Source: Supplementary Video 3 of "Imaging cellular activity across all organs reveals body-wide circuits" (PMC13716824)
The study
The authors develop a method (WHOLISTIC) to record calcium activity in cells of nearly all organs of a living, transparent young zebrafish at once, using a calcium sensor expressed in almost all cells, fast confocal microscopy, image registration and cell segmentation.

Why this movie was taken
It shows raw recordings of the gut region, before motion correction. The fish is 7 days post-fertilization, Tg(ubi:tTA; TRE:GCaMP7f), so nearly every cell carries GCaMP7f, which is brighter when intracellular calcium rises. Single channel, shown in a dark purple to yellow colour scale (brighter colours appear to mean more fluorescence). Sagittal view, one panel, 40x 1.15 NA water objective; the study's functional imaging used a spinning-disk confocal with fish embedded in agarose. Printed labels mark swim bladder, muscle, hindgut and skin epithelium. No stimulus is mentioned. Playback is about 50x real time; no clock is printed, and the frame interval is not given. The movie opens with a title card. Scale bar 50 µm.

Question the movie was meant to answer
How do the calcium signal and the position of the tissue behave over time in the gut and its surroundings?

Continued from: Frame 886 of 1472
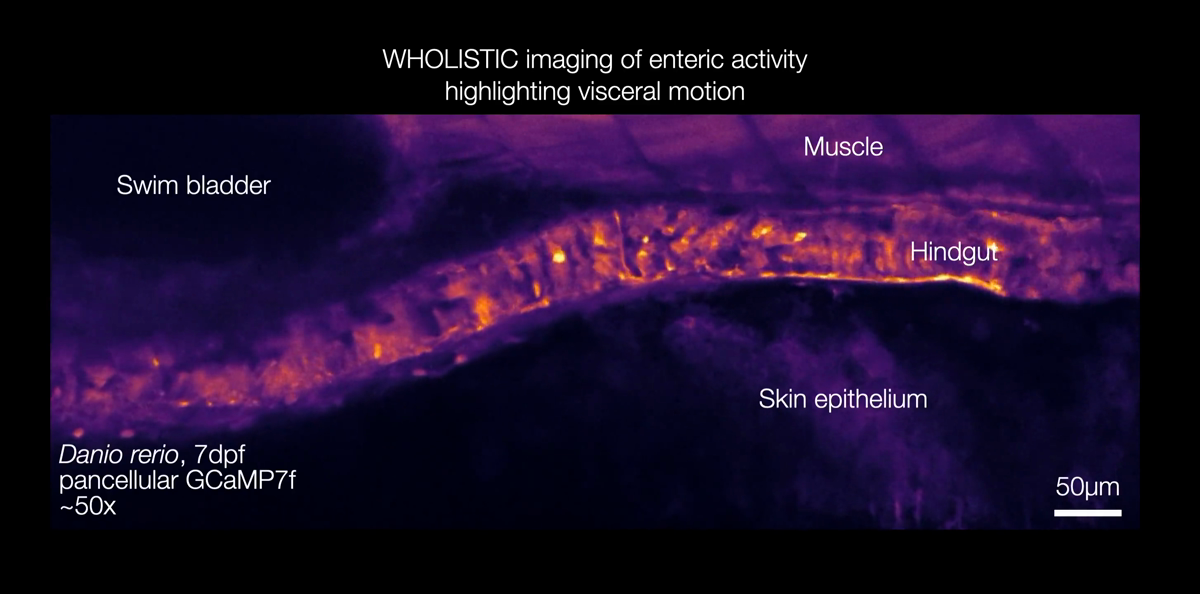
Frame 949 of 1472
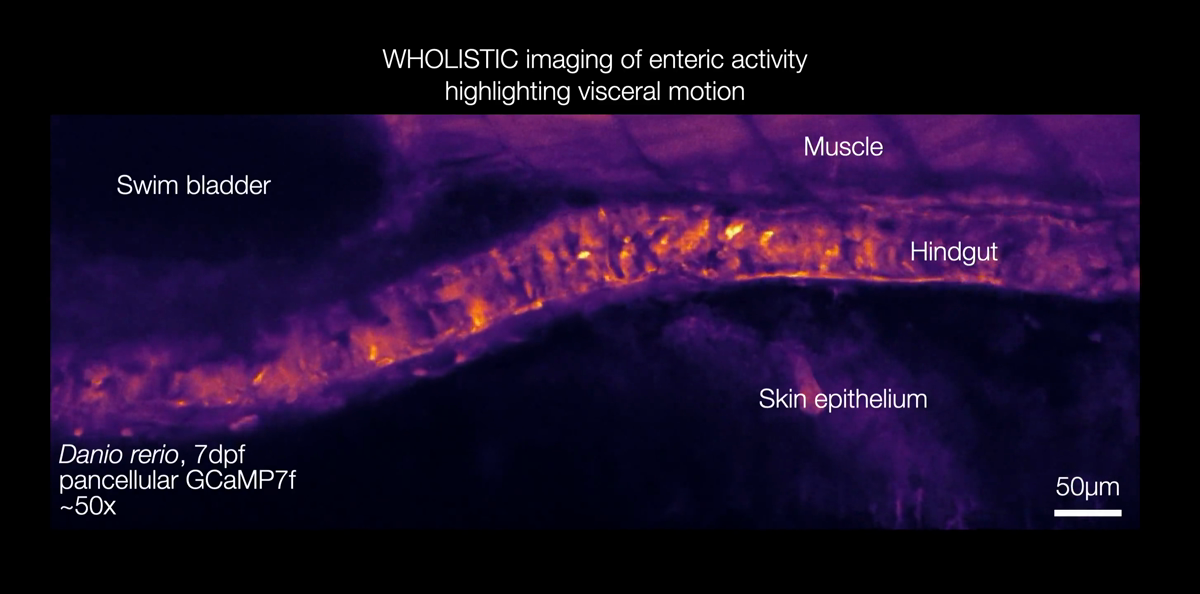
The hindgut repeats its tailward wave in a clear order. After the widened vent-ward segment returns to its narrower shape, the lower wall headward of the crest brightens. Two cross-strands and a branched strand along the upper wall then become very bright at the crest, while the lower wall just tailward glows and bows outward. As these strands dim, lower-wall brightness extends toward the vent, the vent-ward segment widens again and its upper wall brightens; by the end its posture has largely recovered.

This order, resembling the earlier waves, supports a peristaltic wave in which calcium-activated muscle displaces contents into a more compliant segment, though no contents are visible. The main cross-strand remains faintly visible between flares in the same place, so it is probably one cell repeatedly raising calcium. The trunk stays near rest, so this contraction needed no swim burst. Skin cells brighten at separate times: one near the vent-ward gut glows and fades, then an elongated cell brightens.

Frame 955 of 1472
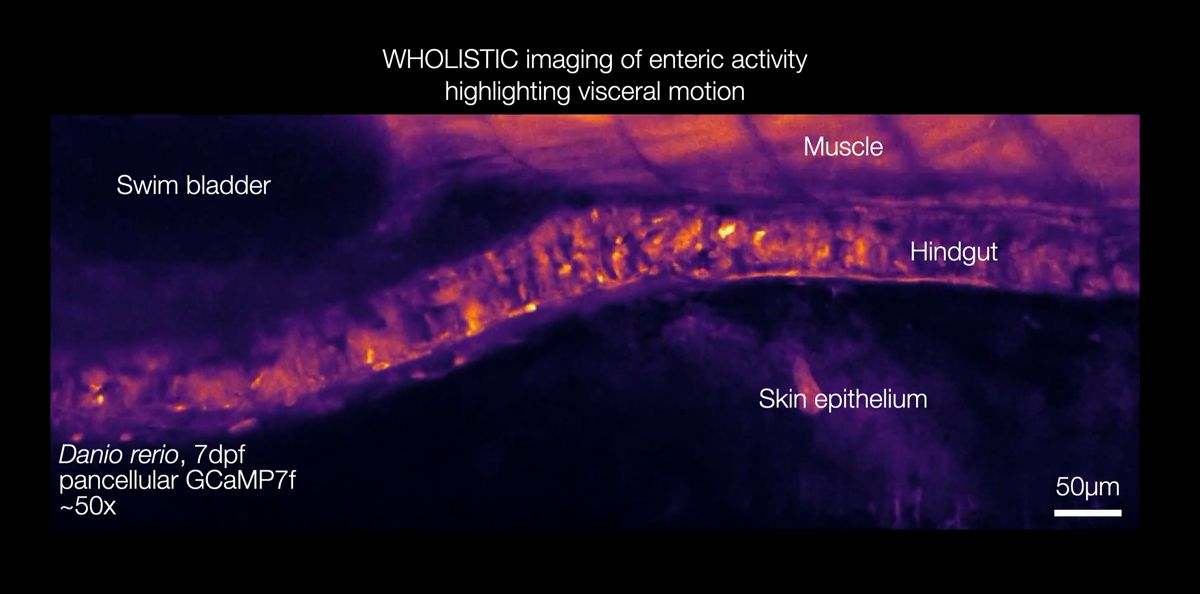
The trunk muscle fires a third whole-field burst, this time just as the hindgut finishes its contraction sequence. All visible segments go from near rest to very high GCaMP7f fluorescence together and have lost much of it by the end. This again fits a shared motor neuron volley and an attempted swim. Within segments, some oblique strips are brighter than their neighbours, perhaps because fibres differ in calcium or sensor level.

The hindgut keeps its posture and epithelial pattern through the burst, so the trunk activity neither squeezes it visibly nor triggers an immediate contraction. Lower-wall brightness toward the vent fades slightly, as expected if muscle calcium is falling after the wave. Bursts have now come during, before and after gut contractions, which argues against a fixed order linking the two. Only small gut cells brighten, one on the lower wall headward of the crest and a few near the headward end, probably local transients.

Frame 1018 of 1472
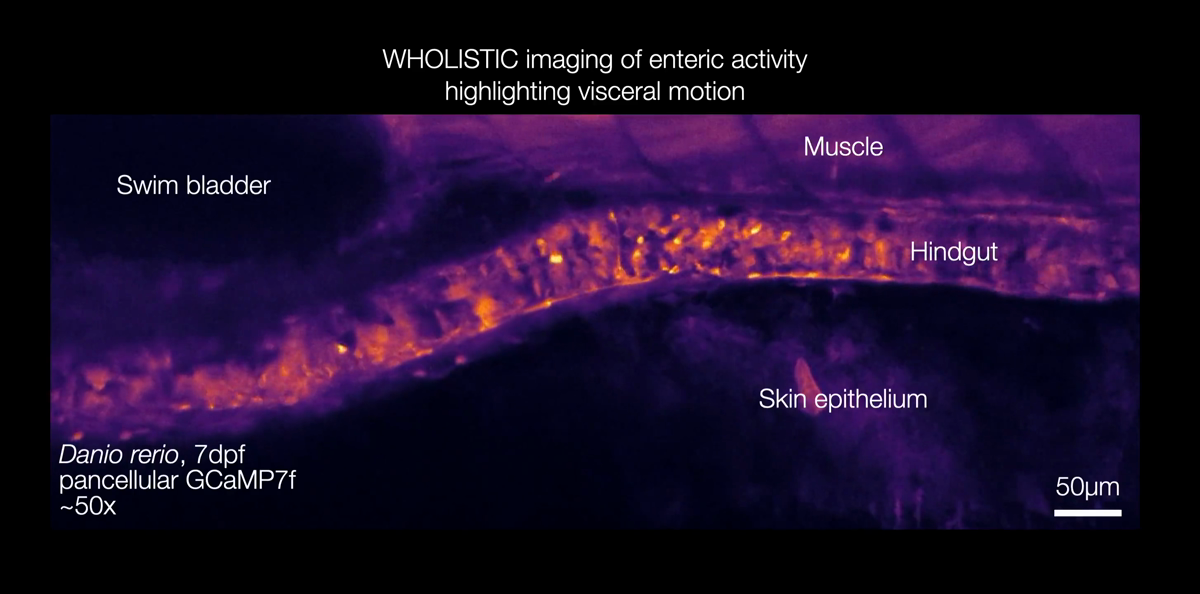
The hindgut runs its contraction sequence again, with a clear constriction. As trunk muscle calcium falls back near rest, the headward gut brightens first. The lower wall headward of the crest and a branched strand along the upper wall then become very bright. Next the main cross-strand flares, and just tailward of it the lower wall indents, narrowing the tube, while the segment beyond widens. Brightness then spreads along the lower wall toward the vent, where the gut bows outward by about 5 µm before its posture recovers.

A narrowed zone with a widened segment ahead of it strengthens the case for a peristaltic wave, probably circular muscle squeezing contents into relaxed gut. The cross-strand is still bright after the indentation eases and the epithelium is back in focus, so its calcium seems to outlast the squeeze; its identity stays open.

This contraction starts about 30 frames after the trunk burst, but also about 70 frames after the previous wave began, which is the gut's usual interval. The gut's own rhythm therefore explains its timing without a trigger from the trunk muscle. The elongated skin cell stays bright throughout.

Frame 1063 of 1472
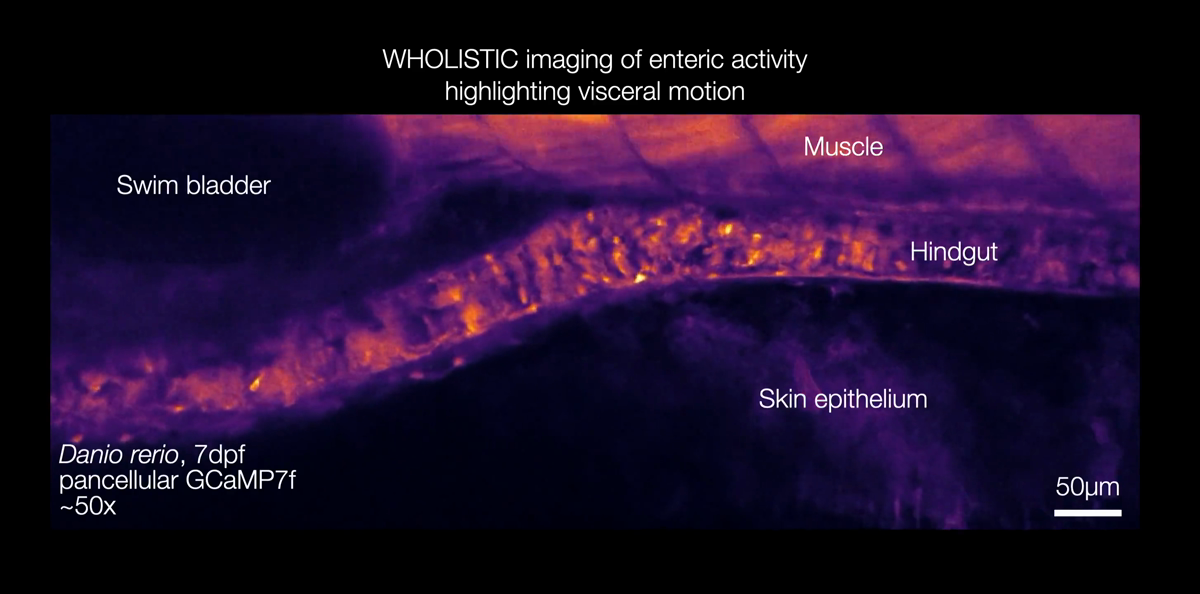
The trunk muscle fires two more bursts while the hindgut rests between contractions. All visible segments brighten together soon after the last gut wave, fall back near rest, then brighten again near the end. The first resembles the previous burst in strength; the second is one of the strongest so far, reaching the top of the display before falling quickly. Motor neuron drive therefore probably varies from burst to burst. They are closer together than the earlier bursts, which may mean the fish is more active.

The gut does not contract after the first of these bursts; its main cross-strand instead fades and its posture stays nearly constant. This weakens the suggestion that bursts trigger contractions. In the quiet wall, a small round cell headward of the crest, bright at the start, goes dark, flashes and goes dark again, a convincing repeated calcium transient. Just after the second burst appears, a compact lower-wall cell near the strand's former base becomes very bright and spots light up across the crest, possibly an early sign of another contraction. The elongated skin cell gradually dims, so its long calcium signal has ended.

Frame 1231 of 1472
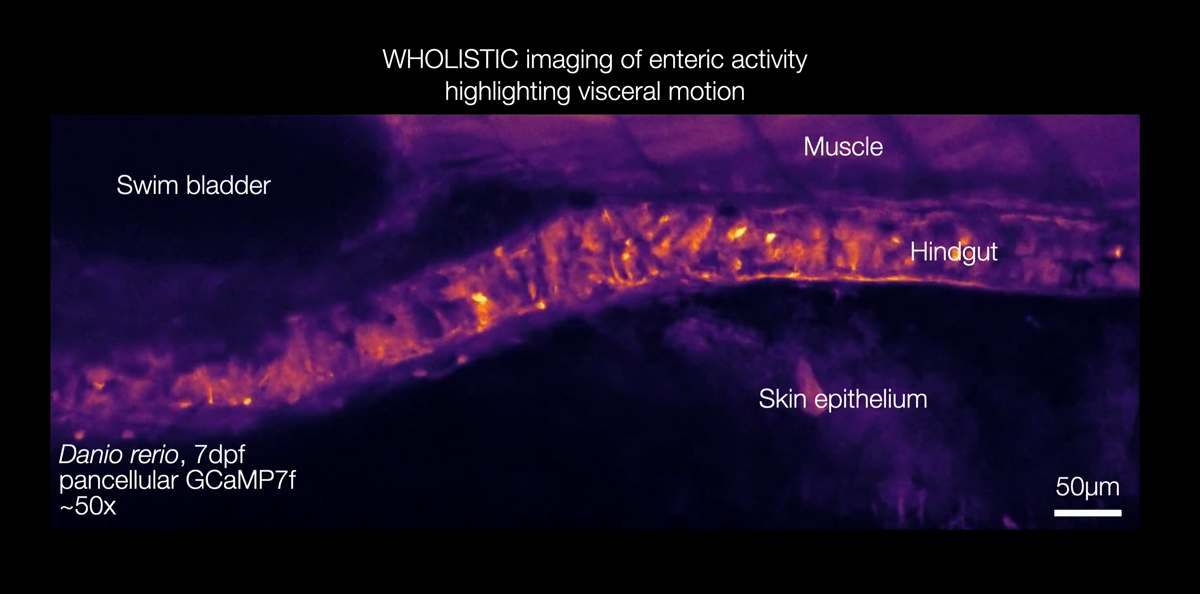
The hindgut follows through on the early sign and runs three waves toward the vent. In the first, the compact lower-wall cell that lit with the trunk burst sits at the foot of bright cells at the crest. The upper wall over the crest, the lower wall headward and patches farther tailward are very bright. The tube narrows tailward of the crest, and the vent-ward segment then widens before recovering, while trunk muscle settles near rest. Soon afterwards, trunk fibres beside the swim bladder brighten alone, a small local recruitment.

The second wave is weak: the crest bulges slightly without a bright cross-strand, the segment just beyond is pinched, and lower- and upper-wall brightness then moves to the vent-ward segment, which still widens by a few micrometres. The third is among the strongest. Lower-wall cells headward of the crest flare for about 50 µm, netlike strands sweep over the headward shoulder, and the main cross-strand flares as the crest swells. The lower wall just tailward then glows, and the next segment widens, though the bulge fades before the vent. The lower wall there is still lit at the end, as strands at the crest thin out. These waves come roughly 60-75 frames apart, in keeping with the gut's regular rhythm, and neither of the last two follows a whole-field trunk burst.

An elongated skin cell, apparently the one that had faded, lights again, so its calcium signal probably recurs.

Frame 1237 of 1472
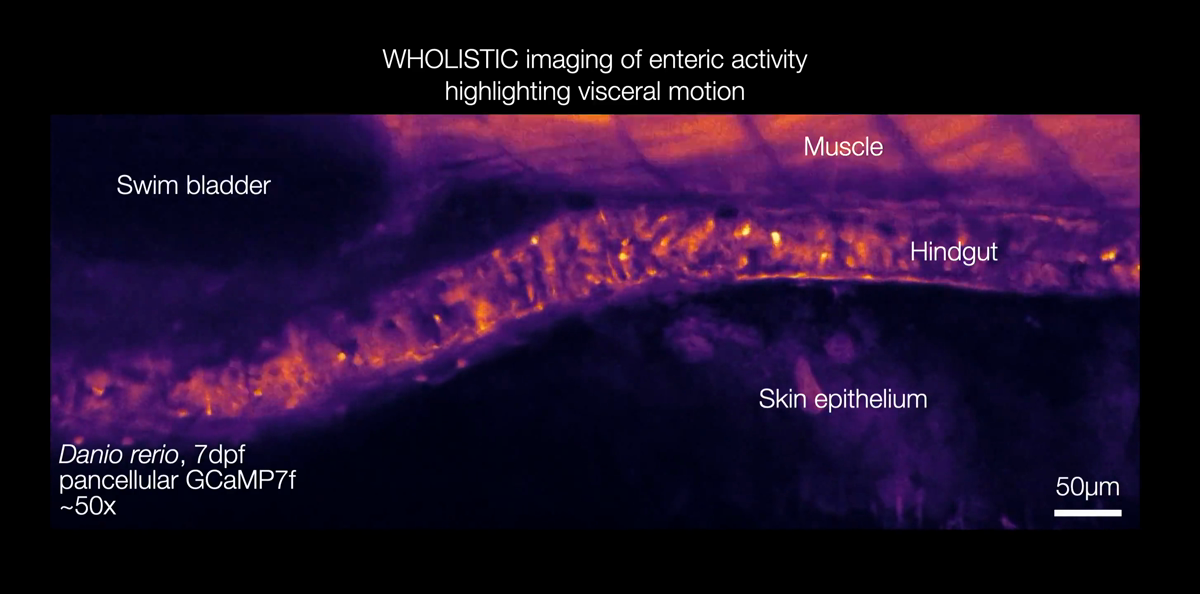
The trunk muscle fires another whole-field burst while the hindgut holds its posture. All visible segments go from near rest to very high GCaMP7f fluorescence together, then lose much of it but stay above baseline. This fits another motor neuron volley and attempted swim, comparable to the strongest earlier bursts.

The hindgut keeps its width and columnar pattern, and the lower wall toward the vent stays lit from the wave that has just passed, so the burst neither squeezes the gut nor visibly interrupts that activity. A bright headward epithelial cell dims. Near the vent, bright spots enlarge and lie several micrometres farther headward, either because a neighbouring cell fires or because the twitch shifts tissue slightly.

After the flash, a round skin cell about 20 µm across and patches beneath the crest brighten. Keratinocyte calcium may be responding to the movement, but a small focus shift could also reveal them. The elongated skin cell stays lit throughout.

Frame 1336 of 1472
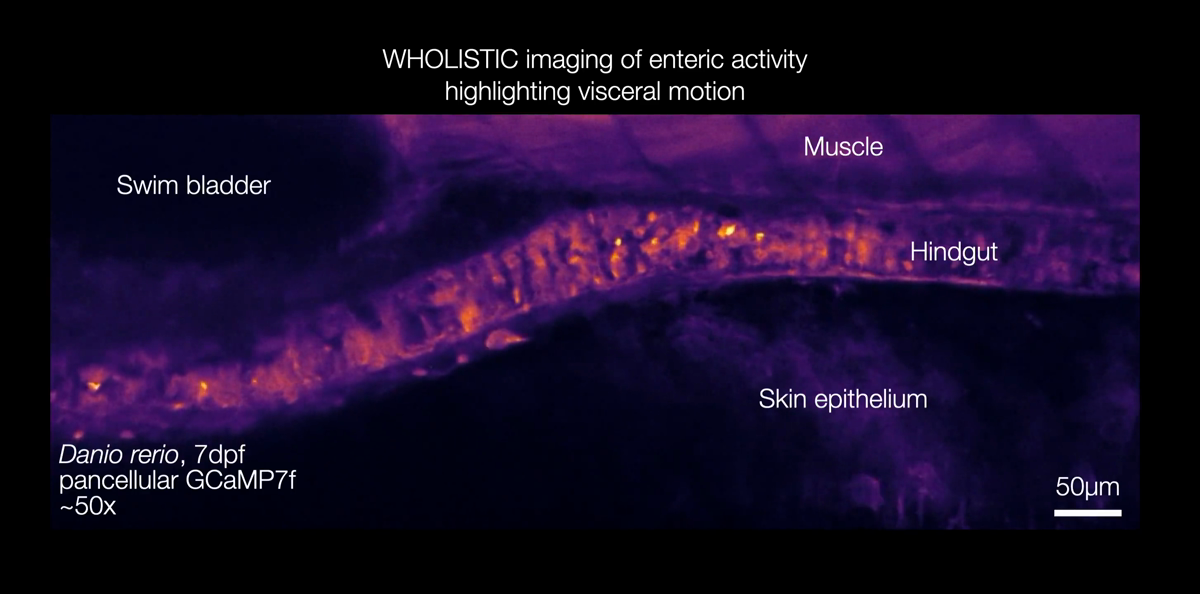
The hindgut clears the calcium left by its last strong wave, then runs a faint one while trunk muscle calcium falls back near rest. The lower wall toward the vent quickly loses its brightness, as expected if smooth muscle calcium is cleared. One lower-wall cell near the crest flares briefly after the trunk burst.

About 70 frames after the previous wave began, small lower-wall patches headward of the crest light. The crest and its upper wall then brighten and bulge slightly, and faint upper-wall brightness appears farther tailward. A bright upper-wall cell tailward of the crest almost vanishes and returns as this passes, probably because the slight movement carries it out of focus. The vent-ward segment hardly moves, so this is probably a weak wave that dies out, arriving on the gut's own schedule rather than directly after the burst.

The skin continues its staggered activity: the round and elongated cells fade while two polygonal cells, the larger about 30 µm across, brighten, peak and fade. Their gradual course, with the gut nearly still, favours keratinocyte calcium transients over the focus shift I considered. Finally, a flattened cell just outside the lower wall, headward of the crest, and two spots in the headward gut brighten; the flattened cell's identity is unclear.

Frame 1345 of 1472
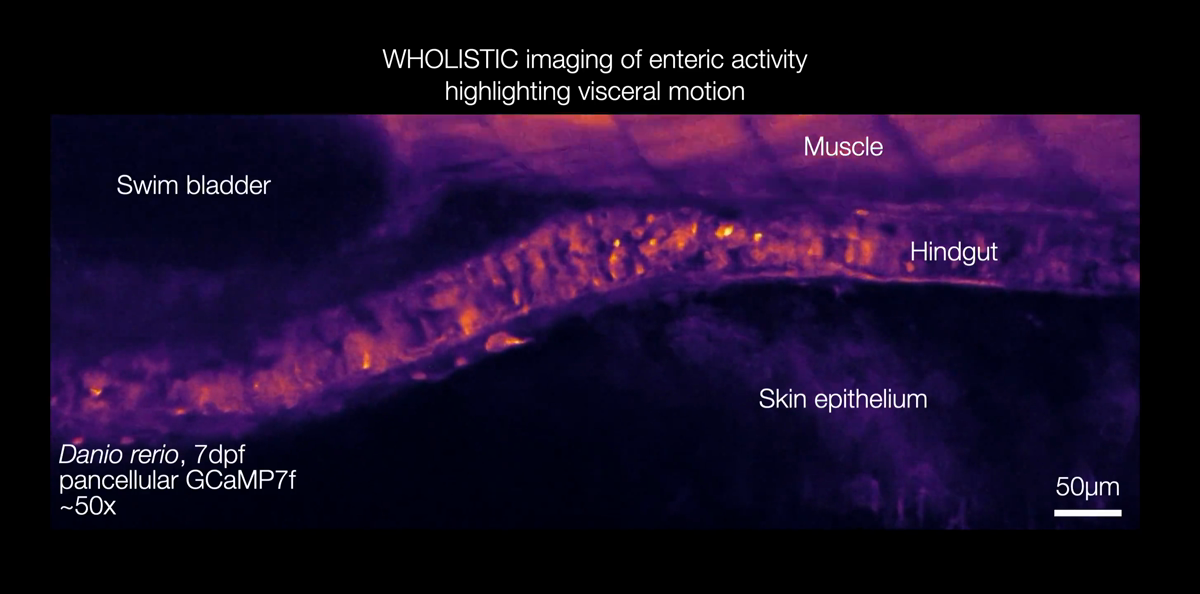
The trunk muscle fires another whole-field burst while the hindgut stays at rest. All visible segments go from near baseline to very high GCaMP7f fluorescence together, then lose most of that rise but stay elevated, which again fits a shared motor neuron volley and an attempted swim. The rise is about twice as strong in the fibres farther from the gut as in those nearer it, while successive segments respond similarly, so fibres at different depths probably differ in recruitment, calcium handling or sensor level.

The hindgut keeps its posture, width and columnar pattern, and its brightest crest cells hold steady, so the burst neither squeezes it nor triggers an immediate contraction. Only a few cells change: one headward epithelial spot dims while another near the lower wall brightens, and a small patch on the upper wall toward the vent lights after the burst begins and persists. These are probably local calcium transients, though a slight twitch-induced focus shift could contribute. The flattened cell outside the lower wall stays bright, while the skin patches fade slightly.

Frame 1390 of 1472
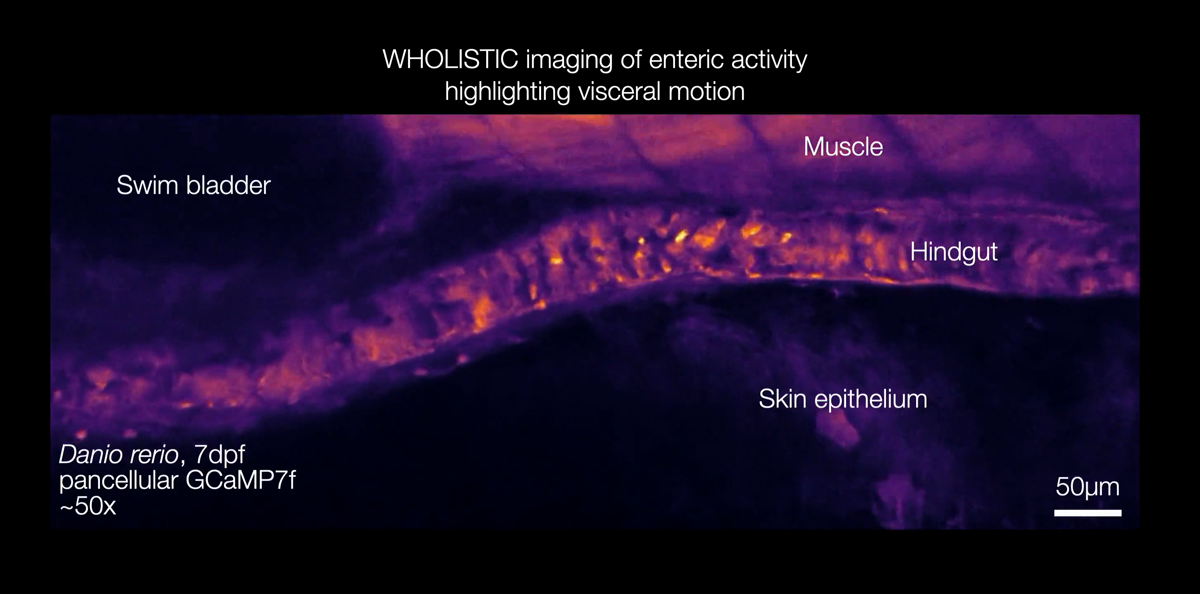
The hindgut sends another contraction wave toward the vent as trunk muscle calcium from the last burst falls. Lower-wall cells headward of the crest light first, then a compact patch at the crest. The lower wall just tailward indents and the next segment widens, its strands and upper wall brightening. Finally the vent-ward segment widens and both its walls glow before the tube slims again. This ordered spread over roughly 300 µm is strong support for a travelling peristaltic wave, probably calcium-activated smooth muscle pushing contents into relaxed gut. The main cross-strand does not flare conspicuously, so its strong activation seems unnecessary for a wave.

The wave closely follows a trunk burst, so a loose link remains possible. The trunk muscle fires again only as the vent-ward gut recovers. This burst is weaker and graded along the body: headward segments brighten clearly while tailward ones barely change, so motor drive this time does not reach all visible segments equally.

The flattened cell outside the lower wall fades, while one polygonal skin cell brightens and slowly dims and another lights later, fitting staggered keratinocyte transients. Single epithelial cells also flash headward and at the crest.

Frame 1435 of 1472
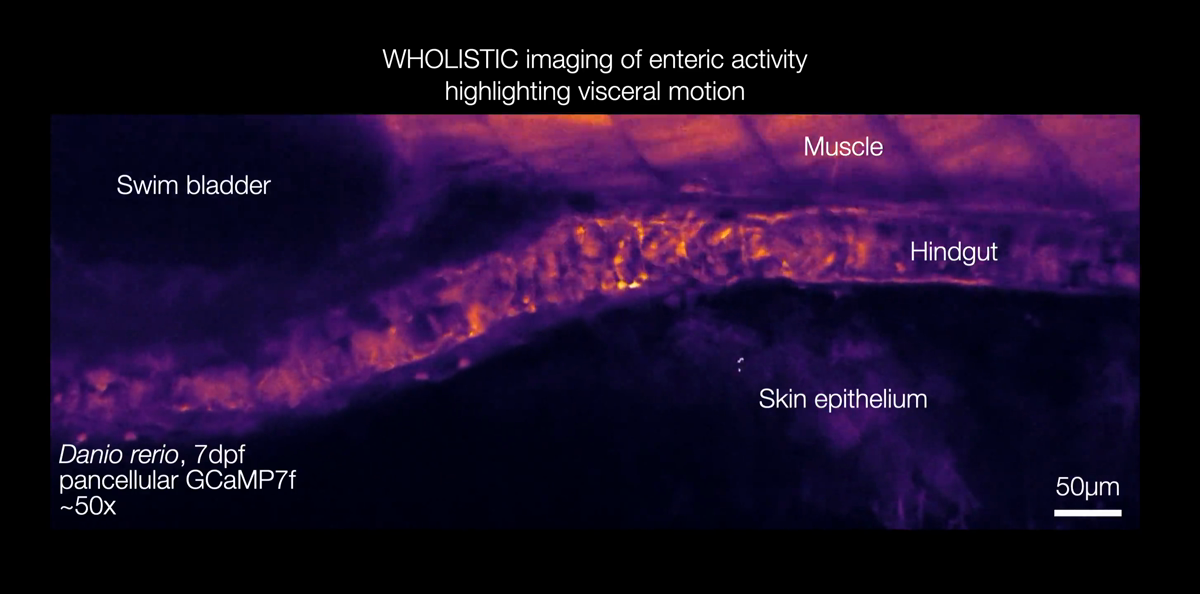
The hindgut rests, then launches another contraction that moves tailward. First the tube holds its posture while the trunk muscle fires a second time within a few frames of its weak burst, now with the tailward segments joining in, and its calcium then falls. One epithelial cell headward of the crest dims, flashes again and fades, a convincing repeated transient.

The headward shoulder then contracts: its upper wall dips, netlike strands replace the columnar pattern, and the crest next to it bulges. As that pattern returns, strands and the upper wall brighten at and beyond the crest, and compact lower-wall cells there flare strongly, with a partial cross-strand above. This sequence resembles earlier waves and comes at about their usual spacing. It probably reflects calcium-driven muscle recruitment, although shear also brings outer-wall cells into focus. The vent-ward end has not yet widened.

The trunk muscle fires again, very strongly, only after this contraction is under way, so that burst did not trigger it; with the previous pair nearly cleared, a tight link looks unlikely. Both polygonal skin patches fade, ending their calcium signals.

